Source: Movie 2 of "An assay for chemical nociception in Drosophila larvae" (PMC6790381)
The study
The authors set up a behavioural test in which a small drop of liquid, acid or a control, is pipetted onto a freely crawling Drosophila larva. They film what the larva does and use the test to ask which neurons are involved in responses to noxious chemicals.

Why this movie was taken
It is the water control of the assay. One larva on a dark, textured surface is filmed in a single colour view, with no fluorescent marker. In the written protocol, a mid-third instar larva explores a polystyrene plate cover for about 10 s, then 1.5 µl of liquid (here MilliQ water) is pipetted onto its posterior end without the tip touching it. It is then watched for up to 10 s; a complete 360° roll along the body axis is scored, while fast crawling, turning and bending are not. The genotype is not stated for this movie (the control strain in the paper is w1118). No clock or scale bar is visible in the frames supplied, and the frame rate is not given.

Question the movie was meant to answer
What does a larva do before and after a drop of water is applied to it?

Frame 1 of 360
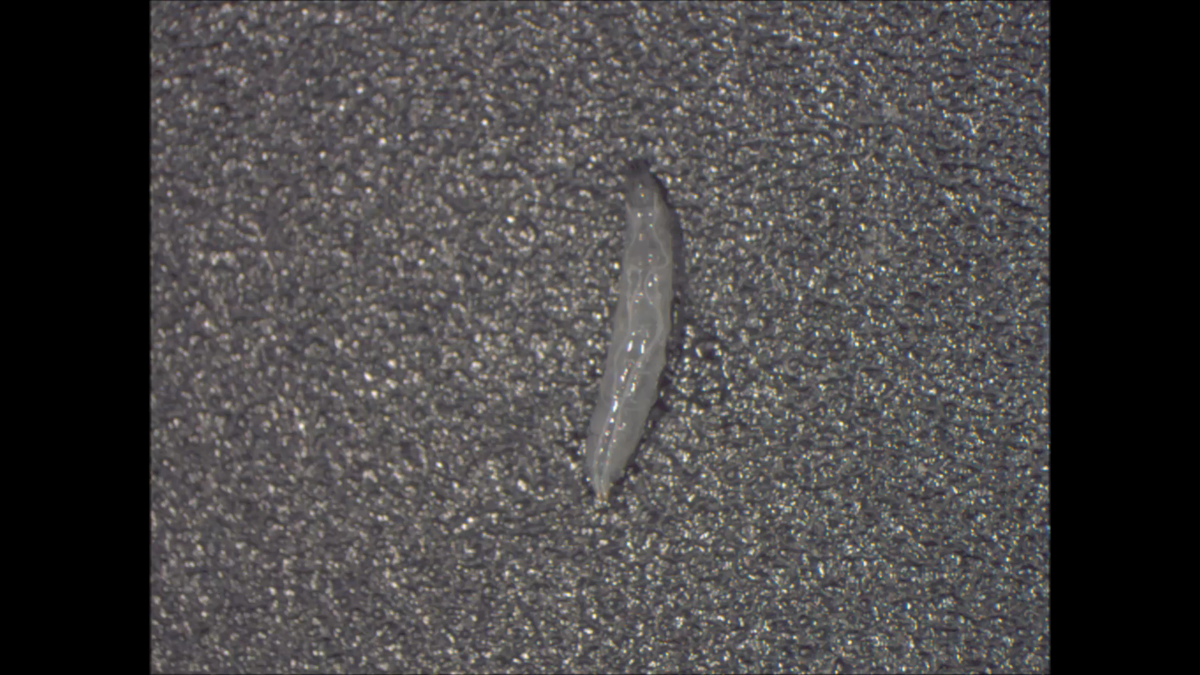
The system is a whole Drosophila larva, a segmented, fluid-filled tube whose body-wall muscles pull on a soft cuticle under the control of the ventral nerve cord. In larvae generally, forward crawling comes from waves of segmental contraction that travel from tail to head. Sensory neurons beneath the epidermis can alter this program: class III dendritic arborization neurons and chordotonal organs detect gentle touch and vibration, while class IV neurons tile the body wall and respond to harmful stimuli, driving the corkscrew-like escape roll. A drop of water on the tail delivers contact, wetting and perhaps slight cooling without the acid, so it tests whether those alone are enough to make the animal roll.

At this moment the larva is still untreated, with no drop on its body. It lies dorsal side up and nearly straight, since the paired dorsal tracheal trunks show through the translucent cuticle and run back to the amber-tipped posterior spiracles, the target end. The opposite end, darker and rounded, is the head. The elongated, gently curved body shows neither the tight bend that often precedes rolling nor any twist. That posture fits baseline exploration, though a single frame cannot show whether a crawling wave is under way.

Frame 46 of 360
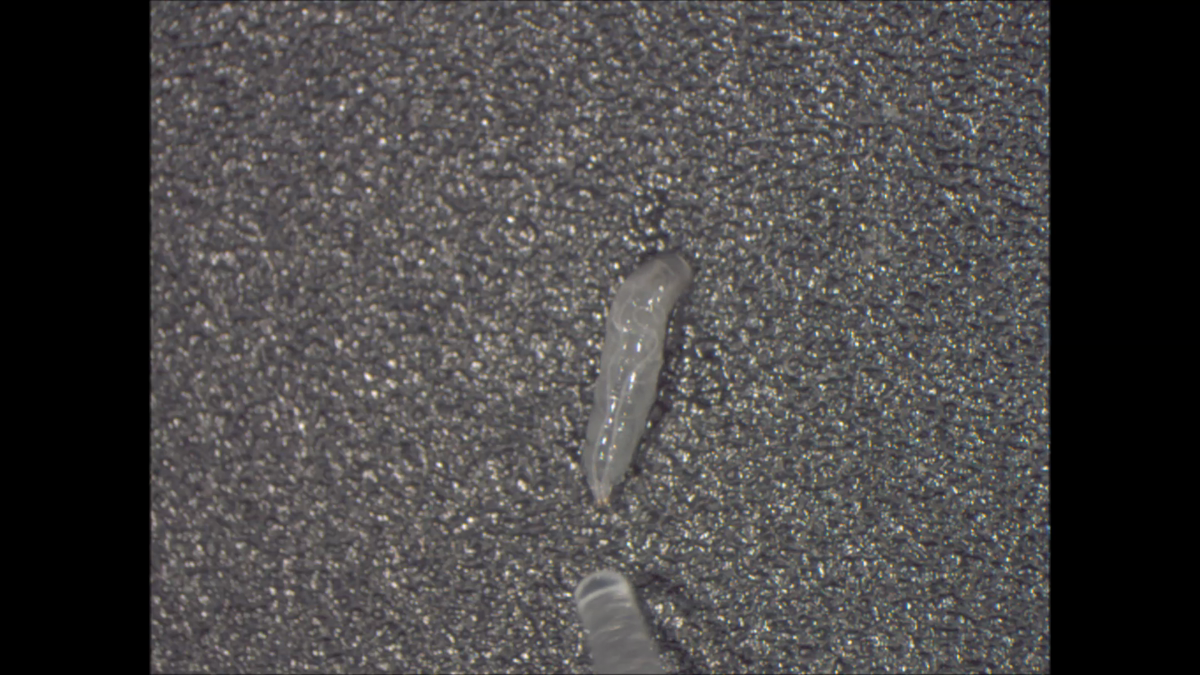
The larva pauses and scans instead of crawling: its tail holds its place while the front withdraws and swings from side to side. The spiracles stay put as the head pulls back, so the body shortens by roughly a quarter and the front becomes blunter and broader. Longitudinal muscles in the head and thoracic segments are probably contracting, pushing body fluid into a shorter, wider shape. The head then turns to one side and bends to the other, which fits stronger contraction on alternating flanks, as in larval head casting.

The pipette tip comes up behind the tail during this interval, but it has not touched the larva and no drop is visible, so this is not a response to water. The withdrawal begins around when the tip appears. Chordotonal neurons might be sensing vibration or moving air, but spontaneous exploration could look the same. The tracheal trunks remain dorsal, so the larva has not rolled.

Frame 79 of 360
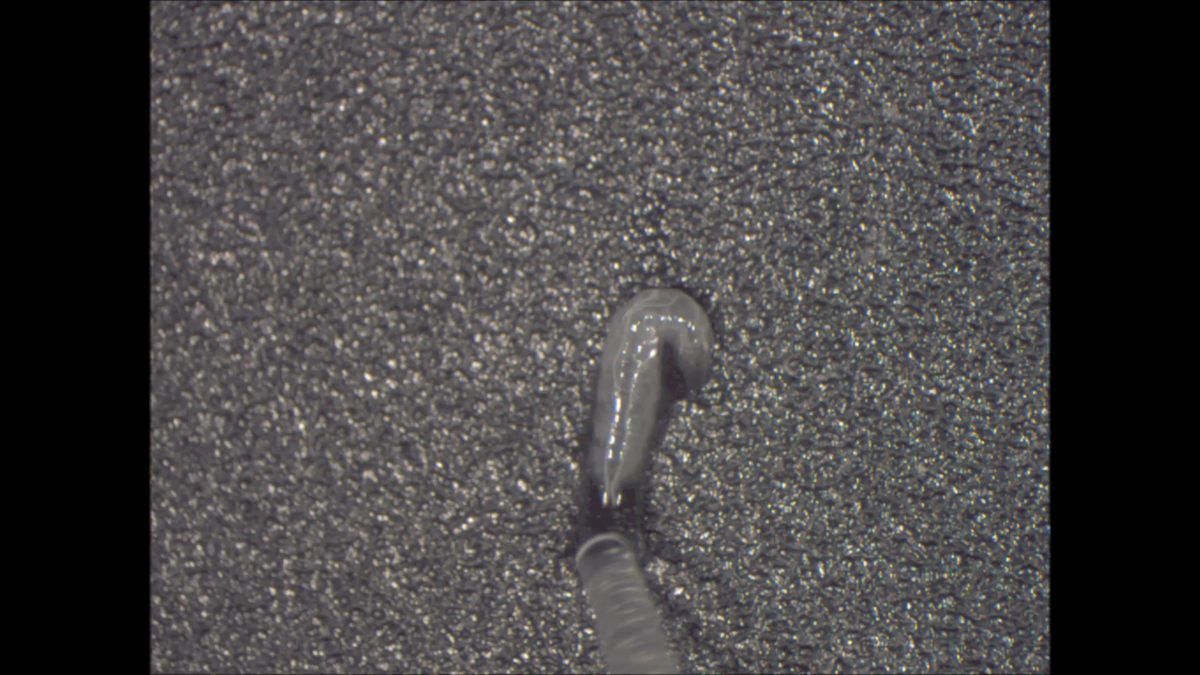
The larva folds its head and thorax into a deep hook toward its right flank, then the water arrives. The bend grows steadily, from a slight turn to roughly a right angle and then a U-shape, while the tail stays anchored. Longitudinal muscles of the right anterior segments are probably shortening while those on the left relax and stretch. Nearly all of this precedes wetting, which begins only two frames before the current one, so although it resembles the C-bend that can come before nociceptive rolling, water did not cause it; a large exploratory head cast, or a reaction to the approaching pipette, fits better.

By the current frame, a dark wet film surrounds the tail, has run forward along the flanks and is already entering the hollow of the hook beside the head. Within about three frames, then, the stimulus has spread from the target end to most of the body, so the animal is being wetted almost whole and not only at its tail. Touch and temperature neurons could now be stimulated along its length, but the tracheal trunks remain dorsal: no roll has begun, and it is too early to judge the response.

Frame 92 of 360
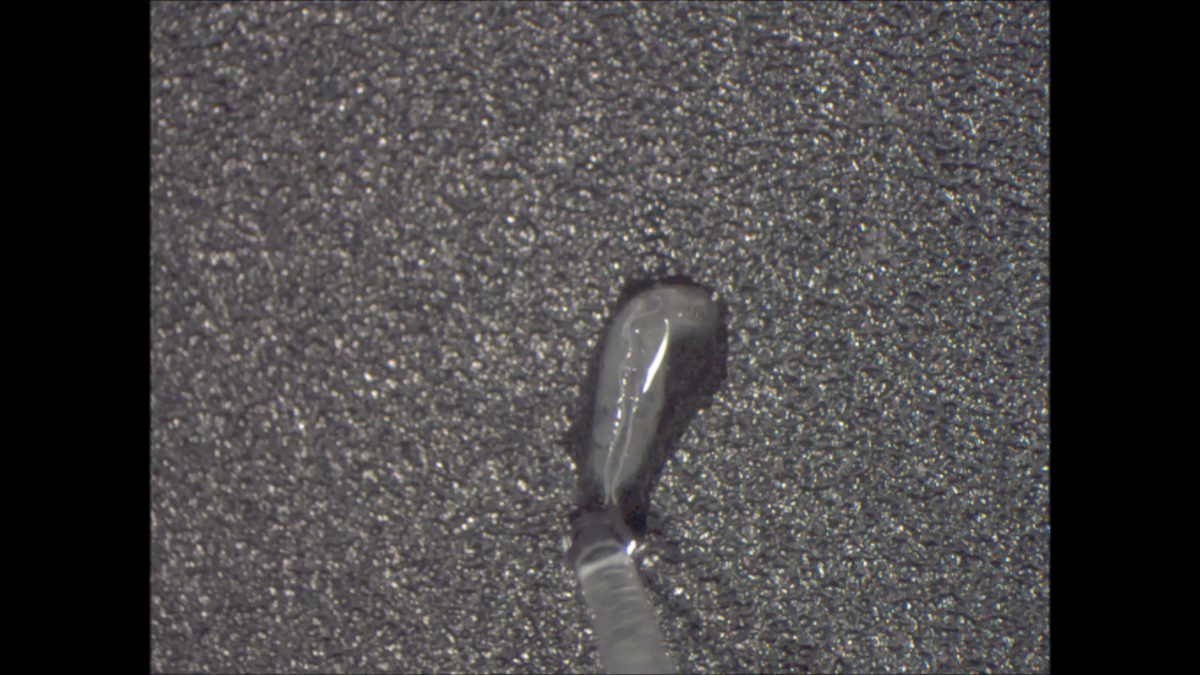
The larva begins to undo its hook as the water engulfs it, and it does not roll. The wet film closes around the head and fills the hollow of the bend. Meanwhile the head swings outward, opening the U toward a right angle while the tail stays nearly in place. Right-side longitudinal muscles in the anterior segments are probably relaxing as those on the left contract. This could be the end of the earlier head cast or a gentle-touch response to wetting; the timing alone cannot separate them, and capillary forces may also shift the soft head.

Touch- and cooling-sensitive neurons along most of the body could now be stimulated, yet the paired tracheal trunks still run along the upper surface, so wetting has not triggered rotation so far.

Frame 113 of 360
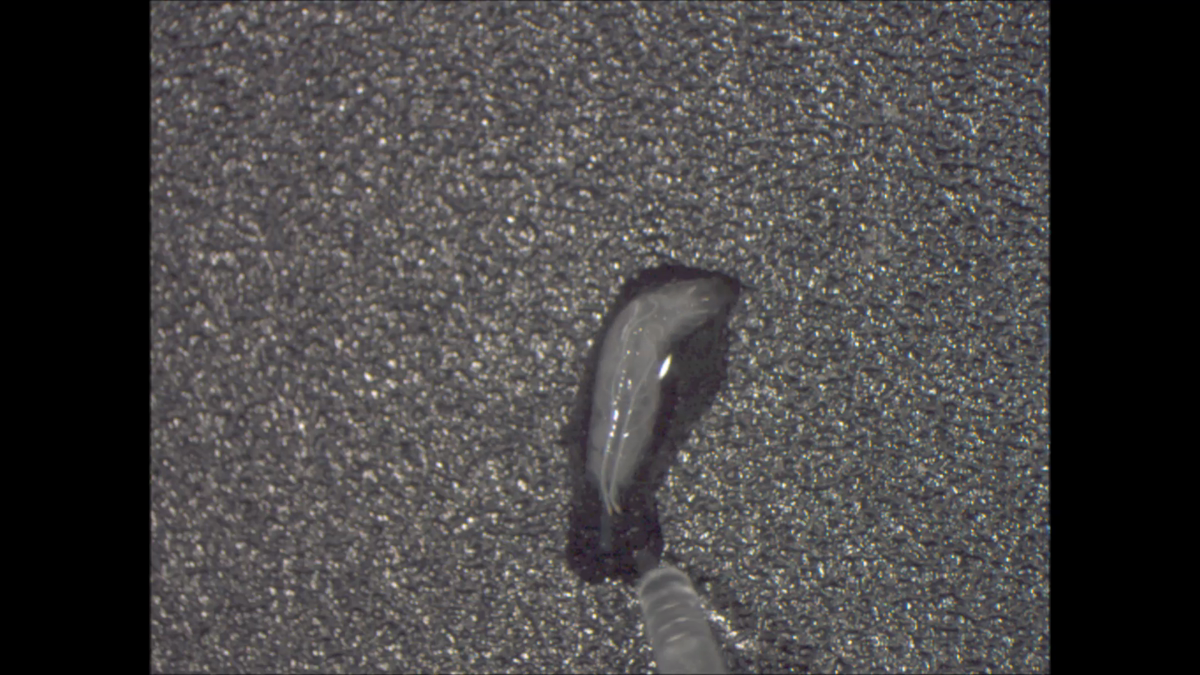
The larva stretches its head and thorax back out while staying bent to the right, and still does not roll. Its blunt, withdrawn front lengthens into a tapered tip that reaches just past the edge of the water film and then starts to draw back, as in a brief probe, and the bend opens slightly. Anterior longitudinal muscles are probably relaxing, letting body fluid push the narrow head segments forward, perhaps helped by contraction of transverse muscles, and then shortening again. This supports recovery from the earlier head cast, though active exploration of the wet surface would look similar.

The tail is still being challenged: a clear, rounded bulge, either more liquid or an air bubble, swells from the pipette just behind the spiracles, then collapses into the film as the tip withdraws, wetting the plate farther back. The spiracles slide back by about a twentieth of a body length and skew toward the bulge. Surface tension pulling on them would explain this, although relaxing tail muscles could look the same. No crawling wave or abrupt recoil follows, so this added disturbance provokes no obvious escape. Both tracheal trunks remain dorsal, with no sign of a roll. Any touch or cooling signals have therefore not engaged the rolling circuit so far.

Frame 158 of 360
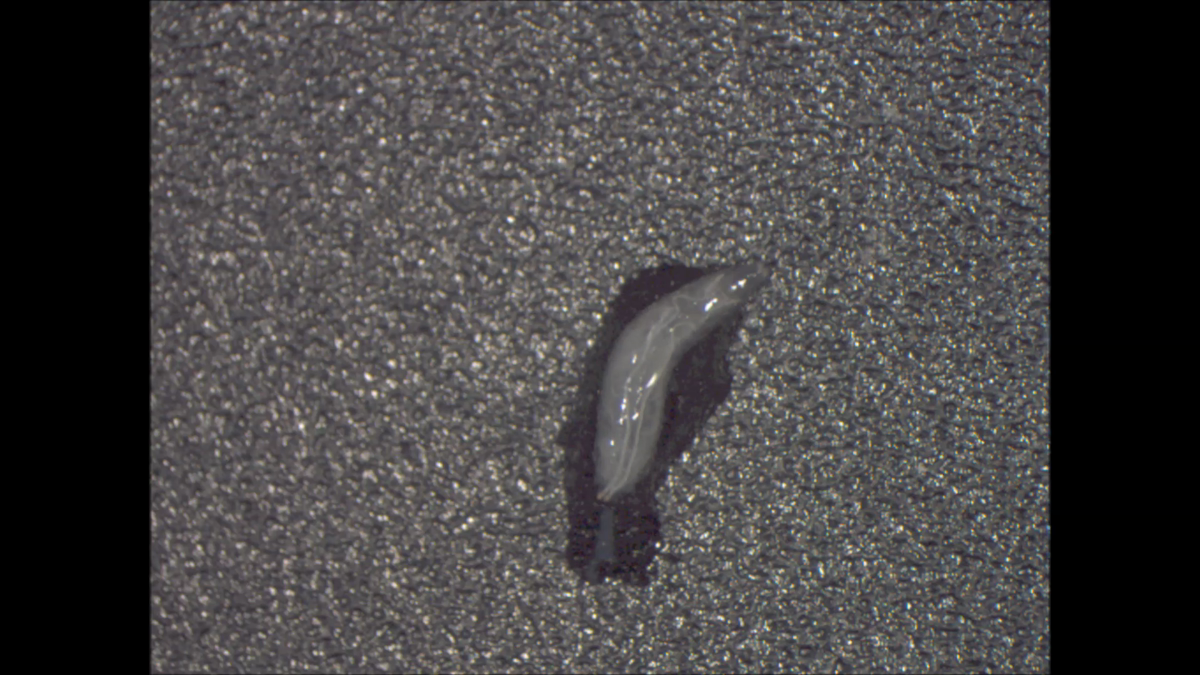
The larva appears to be returning to locomotion, heading out of the water without rolling. It first draws its head in and blunts it inside the film, ending the earlier probe. Then, with the tail still planted, the head narrows and lengthens in stages until it pushes past the edge of the film onto dry surface. The bend relaxes from a hook to a shallow curve, probably as tension in the right and left anterior longitudinal muscles evens out. Only at the end do the spiracles shift forward, by about 4% of a body length, leaving wet ground behind them, while the rear becomes blunter.

That tail step fits the start of a forward wave: in crawling larvae generally, the posterior segments contract first, and the tail, gut and head advance almost together. One small step does not show that a full wave will follow, and it could be a delayed touch response or spontaneous crawling.

Both tracheal trunks stay dorsal. Even with the pipette gone and the body wet, water has not recruited the rolling program; crawling and straightening would not score.

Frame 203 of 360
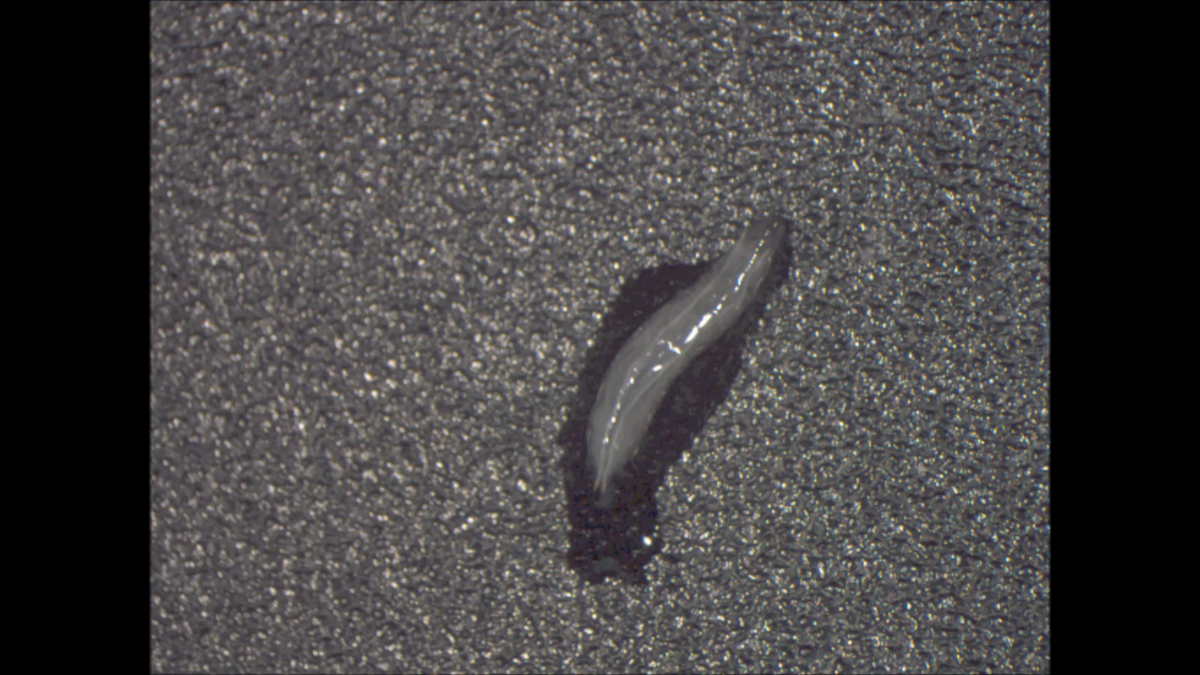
The larva straightens and probes ahead, then starts a new crawling step as the interval closes. Its spiracles first slip back by about 4% of a body length as the blunt rear lengthens again, while the head edges forward, so the two ends move apart and the right-hand curve flattens. Posterior longitudinal muscles are probably relaxing, letting body fluid restretch the rear. The earlier small tail step is lost completely in this slip, so it was a brief posterior contraction that won no ground.

The head alternately narrows and blunts, then late in the interval swings quickly to the left, leaving the body in a shallow S. This fits anterior longitudinal muscles contracting on the left while the rear keeps some of its earlier right bend, as in a new exploratory head cast. Within the same few frames the tail, planted until then, moves forward by about 6% of a body length, probably because the posterior segments have begun to contract again. In other work, peristalsis likewise resumes at the tail after a head sweep (PMC3156121). A mild response to wetting remains possible.

The tracheal trunks still show along the upper rear, and the water-coated larva has not completed a roll.

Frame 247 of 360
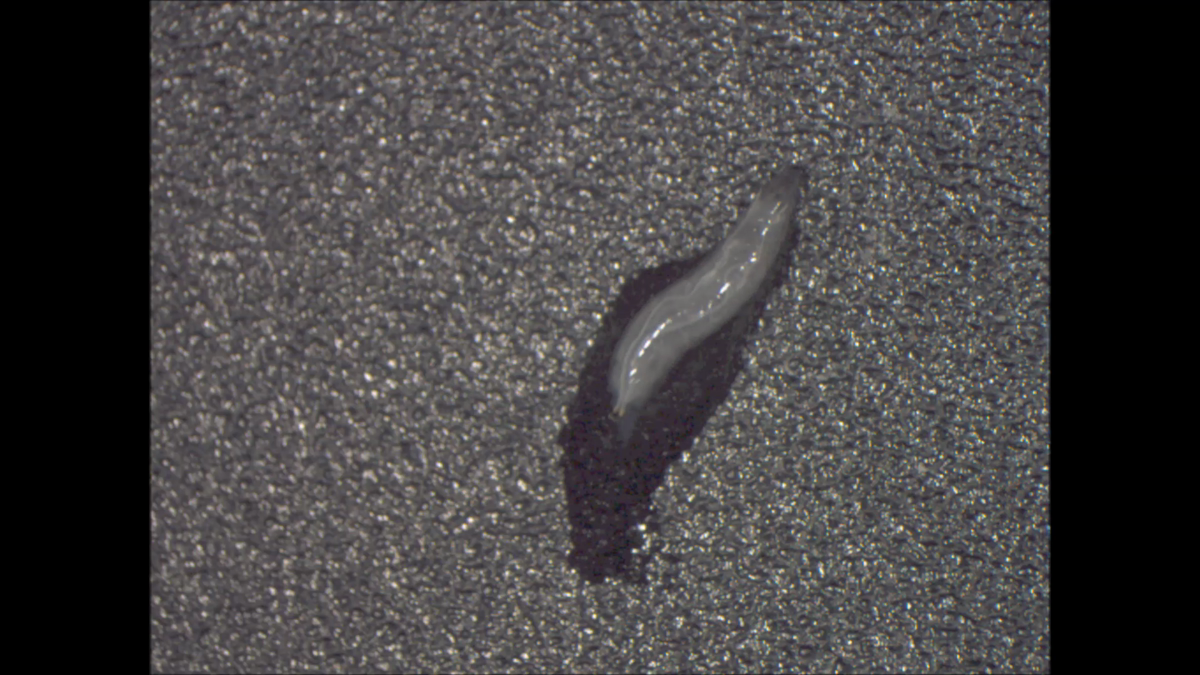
The larva makes its first substantial forward progress since being wetted, in two tail steps of which the first largely fails. The tail step already under way carries the spiracles forward by roughly another tenth of a body length, but then they slip back by about two thirds of that. During the slip the head stays blunt and gains nothing. The head then narrows, lengthens and pushes farther onto dry surface, and the tail follows with a second step of nearly a fifth of a body length, leaving wet ground behind it. This one is still held at the current frame.

The rear is shorter and blunter, as expected if posterior longitudinal muscles contract and drive fluid and gut forward. The tracheal trunks look wavier in mid-body, probably because they slacken as segments shorten. Restarted peristaltic crawling is the likeliest reading, but a wave travelling all the way to the head cannot be traced here. The backward slip might reflect poor grip of the tail on the wet plate: in other work, larvae crawling on a low-friction surface let the tail slide back after each contraction, which they do not do on a rough one (PMC9958210).

The S-shaped body suggests that steering continues alongside propulsion. The paired trunks remain on the upper side, with no axial rotation, so the larva's response, if it is one, is crawling away and not the scored nociceptive roll; spontaneous locomotion would look the same.

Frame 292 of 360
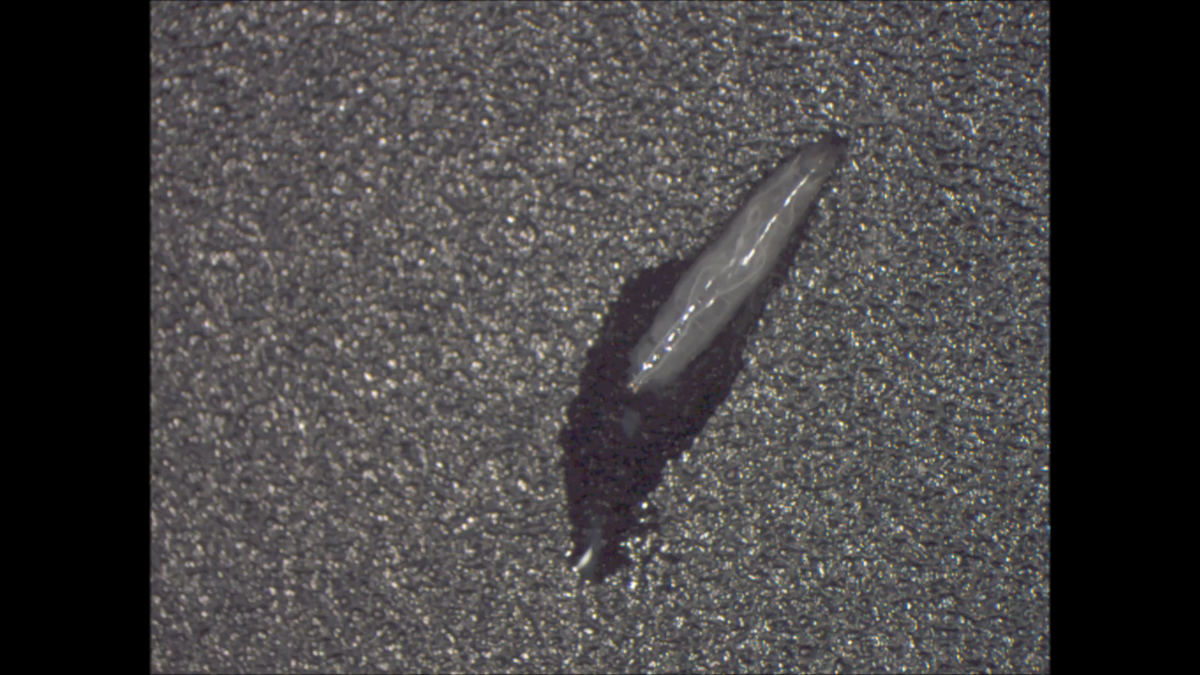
The larva keeps crawling out of the water, but in uneven strides. Its rear first restretches and the spiracles slip backward, giving up about two fifths of the large step just before, while the head blunts and stays put. The spiracles then begin to creep forward, the head segments narrow and lengthen in a quick reach, and the tail moves on past the ground it had lost. After that the spiracles hold nearly still while the head edges on, so both ends finish ahead, the tail by about a tenth of a body length.

This fits alternating shortening and relaxation of posterior longitudinal muscles, with body fluid restretching the segments. The backward slip might again reflect weak grip on the wet plate, or an incomplete wave.

The S-bend also flattens to a nearly straight body, probably as left and right muscle tension evens out. The wavy tracheal trunks stay dorsal with no rotation, so the larva shows crawling without rolling, which would score as no response.

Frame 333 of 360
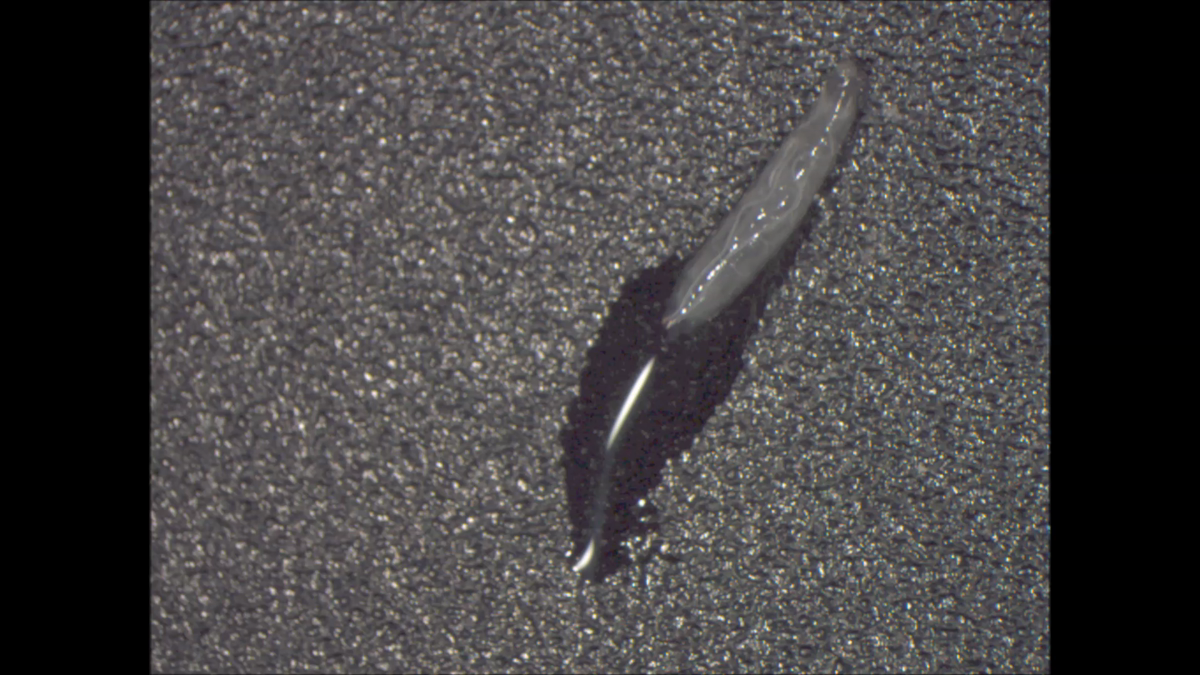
The larva now crawls more effectively, carrying most of its body out of the water in two strides separated by a pause. The tail creeps forward, then head and spiracles advance quickly and nearly together. Through the pause the spiracles hold their place while the head blunts, narrows and blunts again. A second stride then moves both ends ahead, for a total gain of about a fifth of a body length.

Overall length changes little, which fits the piston-like stride known in larvae: tail contraction pushes the gut and head forward before the slower body-wall wave passes through the segments between. That wave cannot be resolved here. Unlike the earlier strides, neither tail step visibly reverses, perhaps because grip has improved as the front body reaches dry ground.

The head finishes bent slightly left, probably resuming steering. The wavy tracheal trunks remain dorsal, so wetting has still produced no roll; the crawling may be mild avoidance or simply resumed exploration.

